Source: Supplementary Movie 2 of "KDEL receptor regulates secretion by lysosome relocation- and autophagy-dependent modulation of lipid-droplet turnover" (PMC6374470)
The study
The authors use cultured human cells to study how signalling from the Golgi relates to lysosome position, autophagy, lipid-droplet turnover and protein secretion. One protein they test is p62/SQSTM1, an autophagy cargo receptor, in wild-type form and with serine 182 mutated.

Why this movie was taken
It is one of a set comparing p62 variants. Live H4 cells transiently express p62/SQSTM1-S182E (phospho-mimetic) fused to mCherry; lipid droplets are stained with BODIPY 493/503. The colour key is not stated; magenta is presumably p62-mCherry and green the lipid droplets. Confocal time lapse at 37 °C in phenol red-free medium. Large view at left, two smaller panels stacked at right, apparently enlargements; the paper does not explain them. The printed clock, read as min:s, runs from 00:00 to 09:30 over 115 frames, about 5 s apart. No scale is given.

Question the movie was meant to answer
How do puncta of this p62 variant and lipid droplets behave relative to each other over time, in position, contact and movement?

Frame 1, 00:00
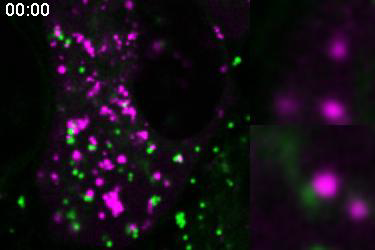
This transfected H4 cell holds two populations that autophagy can bring together: p62 bodies and lipid droplets. From other work, p62 oligomerises into condensates, binds ubiquitinated cargo and links it to LC3 on forming autophagosomes. Droplets store neutral lipid, which cytosolic lipases or lysosomal lipophagy can release. The S182E substitution imitates permanent phosphorylation at serine 182, so the experiment asks whether p62 in this form meets droplets, stays with them and travels with them.

At the start, p62-S182E is already concentrated in many discrete bodies and a few large irregular clusters, crowded into the cytoplasm on one side of the unlabelled nucleus, with little diffuse signal. The clusters could be aggregated bodies or closely packed autophagic structures, and overexpression may enlarge them. A neighbouring region has droplets but almost no p62, probably an untransfected cell; this fits the presumed marker assignment, since BODIPY stains every cell but transfection does not reach all of them.

Within the expressing cell, many droplets abut or partly overlap p62 bodies, while others lie free. In one enlargement, a dim droplet sits against a bright p62 body, whereas the nearby p62 body has no clear partner. One frame cannot distinguish tethering from chance crowding; shared movement over time would favour attachment.

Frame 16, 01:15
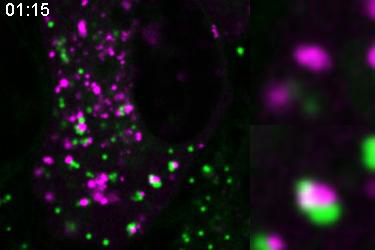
The p62-S182E bodies hold on to their droplets while they move, and two of them come to share one p62 outline. In the lower enlargement, one p62 body keeps its droplet from 00:00 to about 00:45 while the pair swings round, so this looks like attachment rather than chance crowding. The neighbouring p62 body, which I said had no clear partner, shows its own droplet by 00:15; that droplet was probably out of focus at first.

By 00:50 the two pairs have come together. Their p62 signals are still separate at 01:00 but share one outline from 01:05, and by 01:15 this elongated p62 signal, flanked by droplets, covers about the area of the two bodies added together. In other cells p62 bodies fuse (PMC5939046), so slow fusion is possible, but end-to-end docking would look the same at this resolution, and overlap does not prove that droplets are engulfed. Motors probably help move the pairs, though diffusion could suffice over this short distance.

In the upper enlargement, a droplet beside a dim p62 body at 00:10 is gone by 00:15, yet one is clear there again at 00:50 when p62 brightens. Loss of focus explains this more simply than release. Meanwhile the large p62 cluster loosens into separate bodies, so it was probably a group of packed bodies rather than one solid aggregate.

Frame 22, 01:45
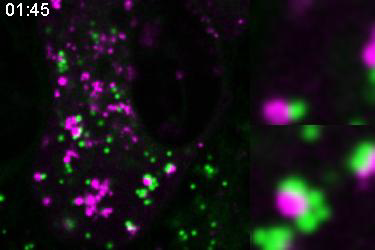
The p62-S182E bodies keep their droplets while the droplets shift around their surfaces, so the link looks durable but flexible. In the lower enlargement, the assembly holds together for the full 30 s, with droplets on opposite sides of one rounded p62 signal. What looked like a single lower droplet becomes lobed by 01:30 and resolves into several small droplets by 01:45. They were probably clustered all along or joined by neighbours; lipid breakdown into fragments is possible but not shown. The adjacent pair also stays coupled as it moves.

In the upper enlargement, the dimmer p62 body sharpens together with a droplet at 01:20, and they stay in contact while shifting together. A second p62 body comes close by 01:25, then fades from the focal plane without visibly taking a droplet. The large p62 cluster also remains mostly droplet-free, so proximity to p62 is not universal.

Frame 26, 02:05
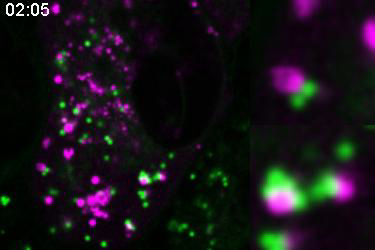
The p62-S182E bodies keep their droplets while the assemblies rearrange and approach each other. In the lower enlargement, droplets flank the central p62 body until 01:55, then sit mostly on one side of it by 02:00 without separating. This fits attachment that can roll or slide, perhaps through several weak contacts across the p62 surface. The small lobes seen at 01:45 merge back into one outline by 01:55, which weakens the lipid-breakdown explanation; a turning droplet cluster fits better, though coalescence is possible.

The neighbouring pair travels as a unit toward this assembly, with its largest step after 02:00. Its droplet faces the assembly and nearly touches it by 02:05, so droplets may bridge p62 bodies, but fusion is not shown.

In the upper enlargement, the p62 body also carries its droplet along, and two small droplets resolve at its edge by 02:05; the second was probably hidden or out of focus. The large p62 cluster regroups and still holds few droplets.

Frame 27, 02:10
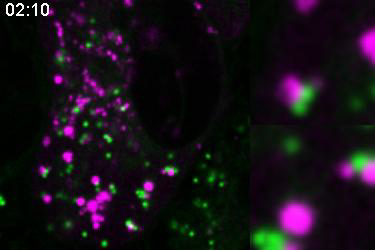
The p62-S182E bodies now show that their droplet links can end abruptly, or at least leave the focal plane. In the lower enlargement, the central p62 body has moved away from its 02:05 position and appears round and bare, without the droplets that had partly covered it. It is one round body about as large as the two original p62 bodies together, which favours fusion over docking. The droplets may have detached, rolled above or below the focal plane, or left with another body. Droplets in the neighbouring cell also change sharply in this step, so a shift of focus is a real alternative, and five seconds between frames is too long to be certain that this is the same p62 body. It now lies beside the separate droplet cluster below, perhaps only by proximity.

The neighbouring pair reverses its approach and moves away, so the near-contact at 02:05 did not hold. Its droplet now sits between two p62 signals, a plausible bridge.

In the upper enlargement, p62 keeps its two droplets, so loss is not general. Elsewhere, small p62 bodies line up in a row near the cell's edge, perhaps along a microtubule, though fast motion during the scan could also produce this.

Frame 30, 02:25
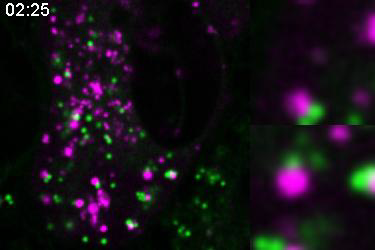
The p62-S182E bodies appear to trade some droplet contacts while keeping others. In the lower enlargement, the bare p62 body leaves the droplet cluster it lay beside at 02:10, so that closeness was probably chance. It shifts toward a dim droplet that had been lying apart; droplet signal blurs against its edge by 02:15 and stays in contact at 02:20 and 02:25. This could be capture of a new droplet, or an old one rolling back into focus, which would mean the links were never lost.

The neighbouring pair settles the suggested bridge: the smaller p62 body separates step by step, while the larger keeps its droplets, which partly wrap it at 02:15. That droplet therefore did not hold both p62 bodies together.

In the upper enlargement, p62 and its two droplets travel together throughout, the clearest sign of durable attachment here. The row near the cell edge breaks into separate bodies, so it was short-lived.

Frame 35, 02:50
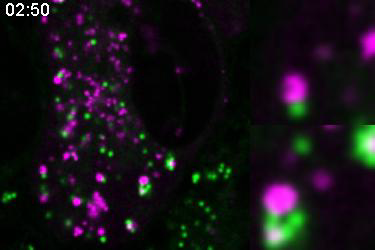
The p62-S182E bodies exchange droplet partners while the links that persist continue to swivel. In the lower enlargement, the droplet on the large p62 body stays in contact, and by 02:40 a second droplet joins it in a short chain. By 02:45 the droplet cluster below, which carries its own small p62 signal, has moved up in one quick step and touches the opposite side, so p62 briefly has droplets at both ends. By 02:50 p62 and the cluster have shifted together the other way. The contacting droplet above is gone from view and the outer one is left behind. Shared movement suggests attachment, perhaps under motor pull, though a single step is weak evidence. If this is the cluster p62 left after 02:10, its return makes my "chance" reading less secure.

The neighbouring pair stays coupled, with droplets partly wrapping p62. In the upper enlargement, one droplet swings around p62 while a second lies apart at 02:35. By 02:45 droplet signal at p62 is elongated, as if the second had come back, and only one is clear at 02:50. The second link is therefore loose or often out of focus, and has not clearly been lost.

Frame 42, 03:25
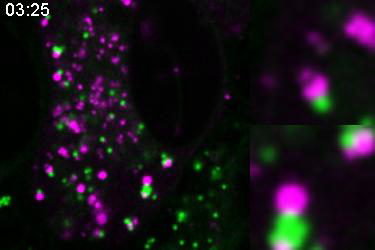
The p62-S182E bodies hold their droplets through 35 s of movement, and the newly formed assembly now looks like a stable attachment. In the lower enlargement, the large p62 body stays joined to the droplet cluster, while the cluster's own small p62 signal shifts around its far end. Droplets therefore often lie between two p62 signals, as a flexible bridge would, though shared membrane or scaffold remains possible. Since this contact persists, my "chance" reading of the earlier meeting is now weaker, if this is the same cluster. Another small p62 body lingers alongside without visibly taking a droplet, then disappears from view.

The neighbouring pair also stays coupled while a small p62 body touches it, separates slightly by 03:20 and is close again at 03:25. In the upper enlargement, p62 moves away and back with a droplet, strong support for attachment. Two droplets show side by side at its edge at 03:05, so the second one probably turns in and out of view. The large p62 cluster loosens into a row of rounded bodies and still has few droplets, so p62 alone does not ensure contact.

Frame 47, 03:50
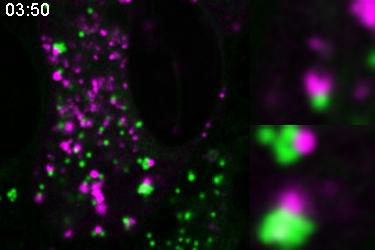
The p62-S182E bodies keep their established droplet contacts while one assembly gathers more droplets. In the lower enlargement, the neighbouring pair moves inward between 03:35 and 03:40 with several droplets alongside its p62 body. By 03:50 these form a cluster on one side of p62, and a previously separate droplet lies at the cluster's edge. Droplets may be held by p62 or by one another; some may simply have turned into focus.

The large p62 body stays joined to its droplet cluster, whose side lobe at 03:30-03:40 folds into a broader, rounder outline, probably by repacking. The cluster's small p62 signal is no longer distinct at the far end, leaving only pale overlap within it, so my bridge reading is less secure. The large p62 body looks smaller and dimmer at 03:50, more likely tilting out of focus or being overlapped than degraded within five seconds.

In the upper enlargement, p62 keeps its droplet throughout. The row of p62 bodies compacts again, still with few droplets.

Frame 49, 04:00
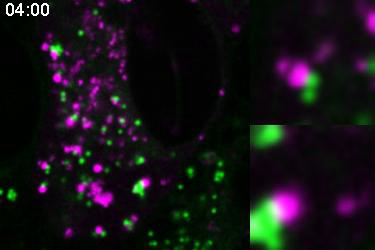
The p62-S182E bodies keep pivoting on their droplets, but one long-lived pair seems to come apart. In the lower enlargement, the neighbouring p62 body swings from the side of its droplets to the end facing the large assembly by 03:55. By 04:00 droplet signal remains there without visible p62. The p62 may have detached, moved out of focus or merged with the assembly's p62, though the latter shows no clear gain in size after 03:55.

The large p62 body is broad and bright again by 03:55, which supports tilting or overlap rather than degradation at 03:50. It then turns and shifts together with its droplet cluster, so this attachment survives. A small p62 body moves nearby without a droplet.

In the upper enlargement, the lobed p62 signal resolves into a large and a small body, and two droplets form a short chain at its edge. The second droplet may be newly captured or, as at 03:05, simply back in view.

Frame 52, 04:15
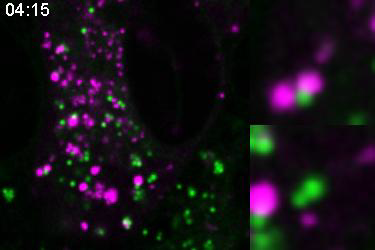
The p62-S182E bodies gather around shared droplets in one place while an established assembly opens up in another. In the upper enlargement, the central p62 body keeps its droplets as they swing beneath it by 04:05. A second p62 body, which in the large view sits with its own droplet farther along the cell's outer edge, away from the nucleus, at 04:00 and 04:05, closes the gap in one quick step by 04:10. By 04:15 the two p62 bodies flank a droplet, and only one droplet is clear. The droplet may bridge them, or one droplet may be hidden; this speed favours motor transport, though it is a single step.

In the lower enlargement, p62 and its droplet cluster shift together until 04:10. By 04:15 p62 is nearly round, dimmer droplets remain below it, and a bright droplet pair lies apart with a small p62 body nearby. That pair may have split from the cluster or entered focus, so this attachment persists but may have lost part of its load.

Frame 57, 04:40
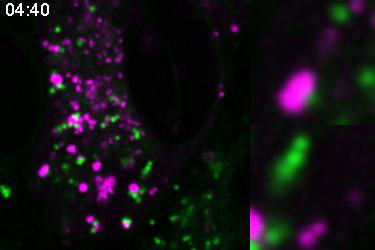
The p62-S182E bodies make new contacts with each other and with droplets, while some droplets gather without them. In the upper enlargement, the two p62 bodies close directly onto one another by 04:20, leaving their droplet at the side, and share one outline from 04:30. The droplet is therefore not needed to hold them together now, which weakens my bridge reading. They stay elongated, so they may be docked or fusing slowly. The droplet remains beside them but dims, probably through defocus or being covered.

At the end of the cell below the nucleus, a p62 body and a separate droplet close their gap stepwise over about 20 s and touch by 04:40. The droplet already shows a p62 signal of its own at 04:35, so this is a meeting of two p62-bearing partners; whether it holds is untested.

In the lower enlargement, the large p62 body moves away with droplets still attached. The free droplet pair becomes one spot, then another droplet arrives, and by 04:40 they form a chain with no visible p62. Droplets can therefore associate without a resolvable p62 body; fusion is unproven. The large p62 cluster loosens again, still nearly droplet-free.

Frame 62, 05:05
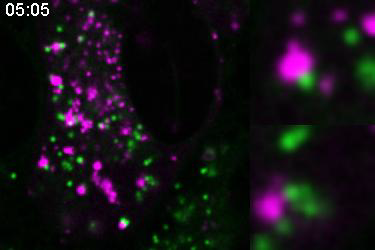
The p62-S182E bodies keep some droplets through another round of turning, while one new contact fails. In the upper enlargement, the droplet that had dimmed at 04:40 is bright again at the p62 edge by 04:50. It then swings beneath p62 and moves with it at 05:05, which confirms defocus or covering rather than loss. The joined p62 signal looks rounder by 05:05, as slow fusion would produce, but it may simply be turned end-on.

At the end of the cell below the nucleus, the p62 body that had touched a droplet at 04:40 draws away from 04:50 and is clearly apart by 05:00. That meeting lasted only about 10-20 s, as a chance or weak contact would.

In the lower enlargement, the droplet-free p62 body closes on the large assembly by 04:55. A pale spot marks p62-droplet overlap there at 05:00, and by 05:05 only an elongated group of droplets is distinct. The incoming p62 may have docked or left focus. The separate droplet chain drops from view, then reappears as a shorter pair, still without p62.

The large p62 cluster stretches into a row reaching a neighbouring p62 body, perhaps along a microtubule, still with few droplets.

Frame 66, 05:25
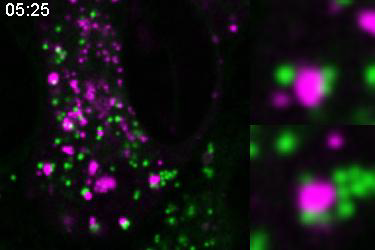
The p62-S182E bodies carry whole droplet groups across the cytoplasm. In the lower enlargement, the large p62 body keeps droplets against it while a droplet chain stretches away at 05:10, then contracts and dims. Between 05:20 and 05:25, p62 jumps toward the neighbouring cell with droplets on several sides, including a bunch of distinct small ones. Such a step suggests motor pull on a linked assembly. The bunch probably turned into focus or refolded; new droplets or fragmentation within five seconds are less likely.

In the upper enlargement, p62 moves away and back with its droplet, then meets a second droplet that had barely moved, as in a chance encounter; attachment is untested. A small p62 body now lies beside it, possibly the side lobe seen at 05:15-05:20, which weakens the slow-fusion reading.

The p62 row compacts again, still nearly droplet-free, while a previously bare p62 body beside it gains a droplet contact from 05:15.

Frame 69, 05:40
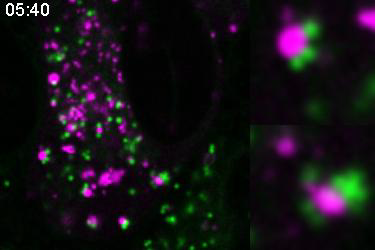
The p62-S182E bodies carry newly met droplets with them, so contact can quickly become attachment. In the upper enlargement, the small p62 body swings between the large one and the newly met droplet by 05:30, like a linker, and all three stay together at 05:35. Between 05:35 and 05:40, the large p62 body makes one long step along the cell's outer edge, arriving with three droplets and a faint p62 signal beside it. This probably reflects motor pull on a linked group. The encounter I called possibly chance now looks like capture, although droplet identities are uncertain across that step.

In the lower enlargement, p62 keeps its droplets while their bunch stretches into a chain, then packs into one outline by 05:40. This reversal favours refolding over fragmentation; coalescence is unproven. p62 narrows and pales where it overlaps droplets, more likely from turning than from loss.

The large p62 cluster loosens and elongates, still nearly droplet-free.

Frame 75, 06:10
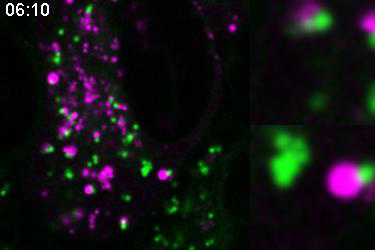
The p62-S182E bodies can lose most of their droplet load while keeping part of it. In the lower enlargement, p62 and its droplets dim together at 05:45, probably through defocus, and droplets flank p62 again at 05:50. By 05:55 a large droplet group only touches one side of p62, with one droplet on the other. The group separates by 06:00, stretches into a branched chain and repacks by 06:10, still apart, while p62 stays round and keeps its single droplet. The departing droplets cohere without resolvable p62, so they probably also hold to one another; a motor could have pulled them off. A different group arriving at 05:55 remains possible. The assembly I called stable was therefore separable.

In the upper enlargement, p62 keeps its droplets almost unchanged until 06:05, then shifts with a droplet still overlapping it by 06:10. Its dimming suggests defocus, so the droplets no longer visible need not be lost. A neighbouring p62 body has a droplet at its edge from 06:00. The large p62 cluster stretches and regroups, still nearly droplet-free.

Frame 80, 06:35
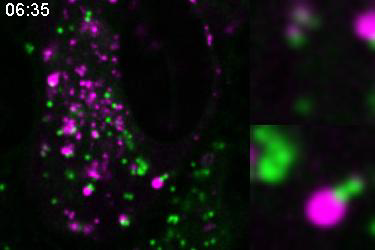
The p62-S182E bodies keep a small droplet load while turning, and the released droplets stay together mostly without them. In the lower enlargement, the round p62 body holds its droplet for the full 25 s as the contact rolls around its edge. At 06:20 pale overlap spreads across p62, as if the droplet passed above or below it. By 06:35 p62 has shifted toward the neighbouring cell, and two droplets trail from it as a chain; the second was probably hidden, though capture is possible.

The released group does not rejoin this p62. One droplet stands apart from the group at 06:25-06:30, while the rest blur at 06:30, then they form one curved cluster by 06:35. This favours a loose, refolding cluster over fragmentation. Another p62 body now lies at its edge, with attachment untested.

In the upper enlargement, the bright droplet swings beneath p62 at 06:15 and is gone by 06:20, lost or defocused. By 06:35 only dim overlapping p62-droplet spots remain, whereas the neighbouring p62 body keeps its droplet throughout.

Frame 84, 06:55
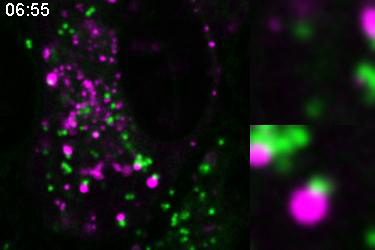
The p62-S182E bodies keep droplets while turning, and the released droplet group now gains a p62 partner. In the lower enlargement, the round p62 body holds its droplet for the full 20 s. The second droplet of the chain is no longer distinct by 06:40, either hidden or lost. At 06:50 p62 blurs, then is bright again at 06:55, so this was defocus rather than degradation.

The released group loosens at 06:40, with one droplet apart, then branches and regroups. By 06:50 a bright p62 body sits against it and stays there as the group stretches by 06:55, so the contact suspected at 06:35 looks more like docking. Part of the large p62 cluster also splits off and extends toward this assembly, still nearly droplet-free.

In the upper enlargement, the dim p62 signal and its droplet stay together until 06:50 but lie slightly apart at 06:55, so this link may be failing. A droplet chain appears nearby at 06:45 and compacts without clear p62, again suggesting droplet-to-droplet cohesion.

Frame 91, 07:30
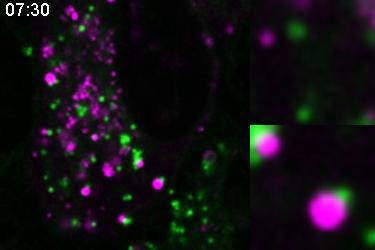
The p62-S182E bodies keep their droplets through another loss of focus, so a droplet's brief absence is poor evidence of release. In the lower enlargement, the round p62 body and its droplet dim together at 07:00, and p62 looks blurred and bare at 07:05-07:10. Droplet signal is back at its edge by 07:15 and p62 is sharp by 07:20, faster than degradation and rebuilding would plausibly allow. Two droplets sit side by side on it at 07:25, suggesting the one missing since 06:40 was hidden, though recapture is possible. By 07:30 a single droplet shows farther round the p62 edge, consistent with rolling.

The released droplet group keeps its newer p62 partner as both shift and the group elongates, which strengthens the docking reading. Deeper in the cell, another p62 body stays coupled while its droplet swings from beneath to beside it.

In the upper enlargement, small sharp p62 bodies pass at 07:10-07:30 without touching the droplet. If one of them is the former partner, that link has failed. The extended p62 cluster contracts by 07:10, still mostly droplet-free.

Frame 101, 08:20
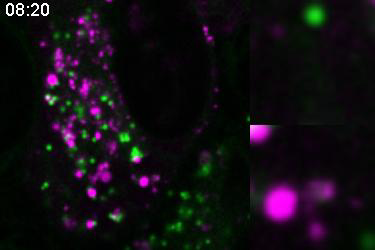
The large p62-S182E body seems to shed its last visible droplet while smaller p62 bodies gather around it. In the lower enlargement, p62 moves gradually back toward its own cell's interior. Two droplets flank it at 07:40, then a dim one passes from its side to its lower edge by 07:55, fades at 08:05 and is not visible by 08:10. p62 stays bright and round, so the whole assembly did not simply leave focus; the droplet may have detached or rolled above or below p62.

Small p62 bodies appear nearby from 07:40 and touch the large body at 08:00-08:05. At 08:15 several form a short chain reaching it, then they part, and by 08:20 one shows pale overlap with faint droplet signal. These are brief contacts between p62 bodies; transfer of the droplet is possible, but it was not followed across.

The released droplet group keeps its p62 partner throughout, further support for docking. In the upper enlargement, a bright droplet moves without p62 attached, consistent with a failed link. The large p62 cluster nearly vanishes at 07:45 and is back by 07:50, too fast for anything but defocus, then stretches at 08:10 and compacts by 08:20, still mostly droplet-free.

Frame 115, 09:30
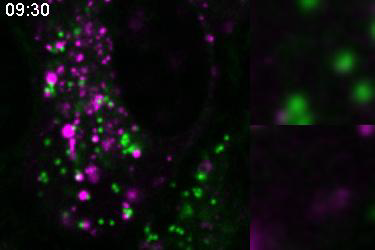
The p62-S182E bodies end the movie as they began: some keep droplets, while others stay bare. The released droplet group remains beside its p62 partner as it stretches into a chain by 09:30, so the docking has lasted over two minutes. At the end of the cell below the nucleus, one slowly drifting p62-droplet assembly has stayed together since 00:00, pivoting throughout, the most durable contact here. Another assembly, at the cell's outer edge, closes on a large round p62 body by 08:45 and stays against it, which suggests capture.

In the lower enlargement, a droplet lies without p62 at 08:30, where p62 and droplet had overlapped, so that contact was loose or coincidental. The large p62 body bulges then as a small p62 body meets it, and a droplet touches its side at 08:35. By 08:40 the small body and a droplet lie together, clear of it, so both contacts were brief. The large body blurs by 09:20, probably from defocus.

The large p62 cluster stays dim, lobed and nearly droplet-free. A different p62 cluster, nearer the outer edge, draws from separate bodies into a round body with a thin p62 tail, with droplet signal at its edge on the way; p62 may be coalescing there. Overall, contacts look flexible and often reversible, with no clear droplet consumption.

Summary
P62 is an autophagy cargo receptor that, in other work, forms condensates and links ubiquitinated cargo to LC3 on forming autophagosomes. Lipid droplets are one possible cargo (PMC5614958). In this H4 cell, p62-S182E formed many discrete bodies and several clusters from the start. Some bodies touched droplets, while others stayed bare. Contacts swivelled as pairs moved together (00:00-01:45). Two pairs met by 00:50, and their p62 signals shared one outline from 01:05 and later looked like one round body. Partners then changed: p62 appeared bare at 02:10, had a droplet again by 02:25, and joined a droplet cluster by 02:45. Linked groups made long steps, probably motor-driven, at 05:20-05:25 and 05:35-05:40. A large droplet group separated from p62 by 06:00 and lay against another p62 body from about 06:50 to 09:30. The large p62 body in the lower enlargement lost sight of its last droplet by 08:10 and met another only briefly at 08:35. One p62-droplet assembly near the cell's end stayed together from 00:00 to 09:30. One large p62 cluster repeatedly loosened and regrouped, staying nearly droplet-free. No droplet was clearly engulfed or consumed in 9.5 minutes.

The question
P62-S182E bodies contact droplets more than chance predicts: about 14% have a droplet at contact distance, against 5% for randomly shifted positions. Touching pairs move together (displacement correlation 0.42, against 0.06 for pairs farther apart). Some contacts last minutes (02:50-03:25, 06:50-09:30), and one lasts the whole movie. The contacts are flexible: droplets roll around p62 (06:10-06:35). They also appear to form and break (capture at 05:25-05:40; separation at 05:55-06:10; a touch at 04:40 that ends by 05:00). Contact is not universal, since the largest p62 cluster remains mostly bare. Loss of focus explains some apparent losses (07:05-07:20), five-second gaps leave identities uncertain, and overlap cannot show engulfment. In the companion movies, wild-type p62 also exceeds chance (31% against 15%; co-movement 0.27), whereas S182A does not (9% against 12%; 0.20). This fits a need for phosphorylation at S182, but shows no clear increase of S182E over wild type. Each variant is one field, with different droplet crowding, mobility and duration, so many cells are needed.

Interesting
First, the released droplet group branched, stretched and repacked with little visible p62 (06:00-06:35). Droplets may tether one another, or sparse p62 may hold them. I am fairly confident of the cohesion but not its cause; p62 knockout and droplet-tether depletion would test it.

Second, some p62 bodies carry droplets while a large cluster beside other droplets stays bare. Bodies may differ in composition, such as ubiquitin, LC3 or membrane, or crowding may limit access. The difference is clear, its cause a guess; co-imaging LC3, LAMP1 and ubiquitin, followed by correlative electron microscopy, would separate these.

Third, p62 bodies seem able to coalesce, but not all do. The two bodies that joined at 01:05 became one round body of about their combined area, and a cluster near the outer edge became a round body with a thin tail by 09:30. The largest cluster never rounded up. Other work reports p62 bodies that fuse (PMC5939046) and p62 bodies that are low-liquidity gels (PMC7782522). My confidence is moderate for the first case and low for the tail, since rotation or vesicles aligned on a microtubule could mimic it and overexpression may promote it. Photobleaching recovery, nocodazole and endogenously tagged p62, imaged in volume, would discriminate.

